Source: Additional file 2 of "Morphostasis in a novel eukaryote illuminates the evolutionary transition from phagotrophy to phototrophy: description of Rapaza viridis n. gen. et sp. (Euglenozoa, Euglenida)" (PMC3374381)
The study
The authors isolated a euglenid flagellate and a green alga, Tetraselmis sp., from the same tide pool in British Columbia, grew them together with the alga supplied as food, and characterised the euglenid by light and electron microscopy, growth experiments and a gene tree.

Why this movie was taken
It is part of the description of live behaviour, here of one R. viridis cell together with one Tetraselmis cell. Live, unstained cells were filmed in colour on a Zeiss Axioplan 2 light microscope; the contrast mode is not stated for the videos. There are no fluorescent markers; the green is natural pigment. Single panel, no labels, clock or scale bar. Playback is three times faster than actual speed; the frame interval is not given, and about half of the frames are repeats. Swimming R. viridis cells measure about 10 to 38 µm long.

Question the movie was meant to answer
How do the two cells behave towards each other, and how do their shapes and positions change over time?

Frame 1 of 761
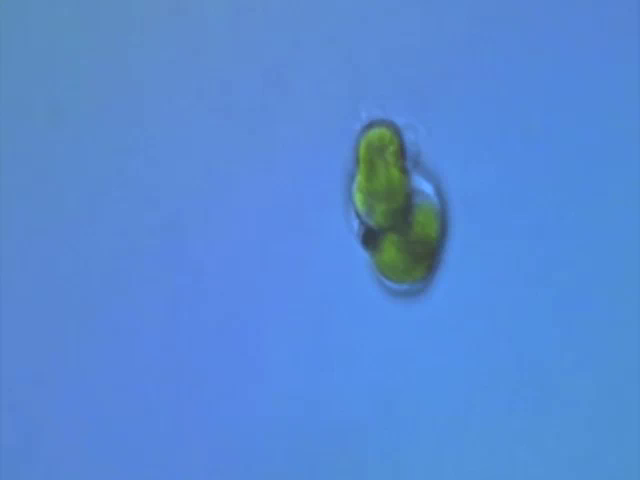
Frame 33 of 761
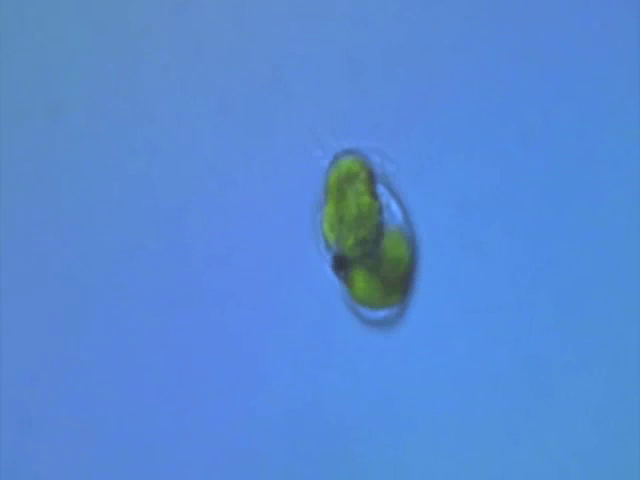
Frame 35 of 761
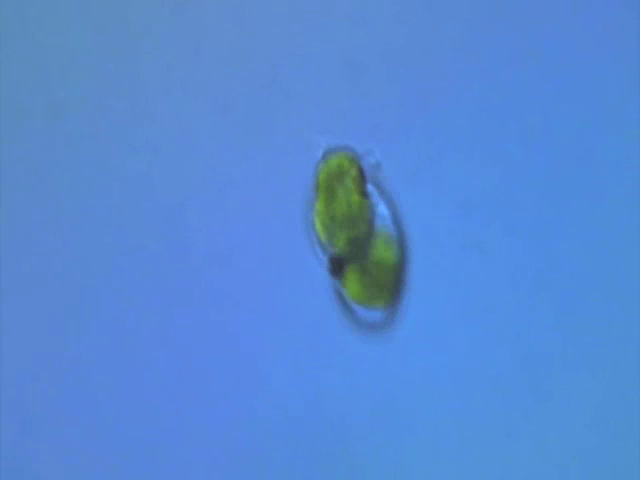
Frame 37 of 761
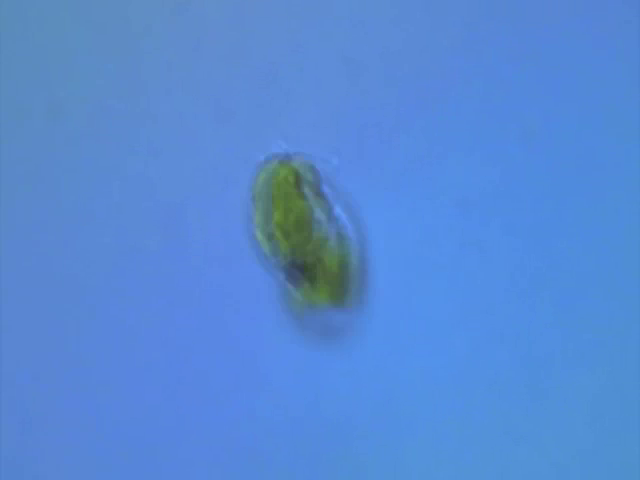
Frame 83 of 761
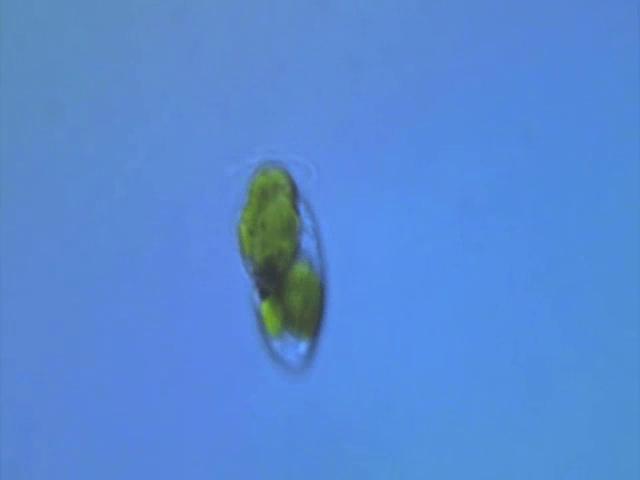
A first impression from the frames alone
The meal could also be a plastid acquisition event, and the predator's plastids look unlike one another. Seen in frames: Rapaza holds several discrete plastids. One near the rear is much brighter and yellower in extended views (44, 83, 196, 239, 391) than the darker one beside it and than the alga. The algal pigment stays one coherent mass to the end. Established knowledge, later than this paper: R. viridis has been reported to keep chloroplasts stolen from Tetraselmis. Inference: the plastids already present may come from earlier meals and differ in age or state, and the movie may show the first step of another acquisition. Thickness and overlap could equally explain the brightness, and no plastid transfer is seen.

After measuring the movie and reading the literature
Bright green patch is probably optical shading
In the one filmed meal, one green body inside the predator looks brighter than its neighbour, but this is probably one-sided microscope shading plus thinner pigment, and later papers (read second hand) already say that the species keeps its prey's chloroplasts.

Rapaza viridis swallows a Tetraselmis cell in this movie, according to the paper's legend. The first reader noticed that the predator's green bodies look unlike one another, one at the rear being vivid yellow-green, and suggested chloroplasts from earlier meals. The tests that would decide this (spectra, fluorescence, or following the same plastid for days) cannot be run on the film, and there is only one meal.

The bright patch is there. In all six extended frames measured it is brighter than the empty background in red and green (apparent optical density -0.03 to -0.10). A pigmented body cannot exceed clear background by absorption, so light is being redirected, as in differential interference contrast or by lensing.

Three results favour optics. Rims are dark toward the lower right, and rear pigment grades from bright left to dark right in 99% of 325 frames, with the same sign in the alga. When the cell tumbles, bright pixels stay toward the upper left in 36 of 40 frames, though the cell points in different directions. The patch is also transient: it is present in 63% of frames in the most elongated fifth, but 6-23% in the three roundest, and stops standing out within one contraction.

Some results go against shading alone. During engulfment the patch lay on the predicted bright side in only 73% of 152 frames, then 56% of 32, near chance. The alga's left rim is less bright than the patch. A colour line drawn from the alga predicts the patch to within 2.4 standard deviations, but by extrapolation in four of six frames, and patch and neighbour deviate in opposite directions every time. Thinner pigment would explain that; a slight pigment difference is not excluded. In Additional file 1, a cell without visible prey, about 5% of green pixels also exceed background, which is weak support.

The biological idea is not new. The source paper shows both euglenid-type and Tetraselmis-type chloroplasts in well-fed cells, says that prey chloroplasts are digested within about 12 hours, and contrasts the species with plastid thieves. Later papers state that R. viridis carries stolen green algal plastids, citing Karnkowska et al. 2023 (PMC7615077, PMC13602068), which could not be opened.

Verdict: a real bright patch in one cell, probably (about 78%) optical shading helped by shape. Engulfment is seen; plastid age, origin, retention and transfer are untested.

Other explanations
1. Thickness, overlap or uncovering as the main cause, about 10%. FOR: patch appears on elongation; its smaller G-minus-R OD (0.003-0.032 against 0.07-0.08) fits thinner pigment. AGAINST: absorption cannot exceed background.
2. Real difference in plastid age, state or origin as the main cause, about 8%. FOR: the paper shows two plastid types in well-fed cells by TEM; the colour residual is small but has the same sign in 6 of 6 frames; the patch is brighter than the alga's rim. AGAINST: the residual is within 2.4 sd of the alga's own line, brightness is transient, and pigment cannot exceed background.
3. Focus, compression or camera effects, about 4%. FOR: blue is floored, rear is blurred in 45. AGAINST: present in better-focused frames (83, 87, 391).
Separately: engulfment is seen; retention, digestion and transfer are untested. The movie cannot decide whether this is a plastid acquisition event.

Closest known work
Nearest opened: PMC3374381 (source). Same species and kind of event, two plastid types by TEM; differs in concluding stable native plastids and digestion of prey plastids.
PMC7615077 (opened, passages): R. viridis has green alga-derived kleptoplasts, with host-encoded proteins targeted to them and one specialised prey, citing Karnkowska et al. 2023. Same acquisition idea; no movie or brightness result.
PMC13602068 (opened, passages): R. viridis harbours plastids stolen from algal prey, same citation.
PMC13592161 (opened, passages): lists euglenozoan kleptoplasty, same citation; its own experiment is pulse feeding of a ciliate.
PMC13066549 (opened; no match for Rapaza or kleptoplasty).
PMC10041101 (Karnkowska et al. 2023): not opened, outside the open collection; its content is second-hand here.
Left as new: only the measurement that this patch is brighter than background and depends on side and shape, a technical point.

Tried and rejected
Pigment amount from blue OD: rejected, near a floor. First length measurement: mask too loose, redone. Whole-cell half-plane test during engulfment: came out weak (73% of 152) to near chance (56% of 32); a local rear gradient and the tumbling test were then used, a choice made after seeing that result. In a check, with a stricter brightness cut and frame-by-frame rim axes, 24 of 24 measurable tumbling frames (655-761) passed; with the looser cut, 36 of 40. Brown-body control in Additional file 1: too few pixels. Following individual plastids through tumbling, or naming the dark bodies as stigma, prey eyespot or food remains: not resolvable.

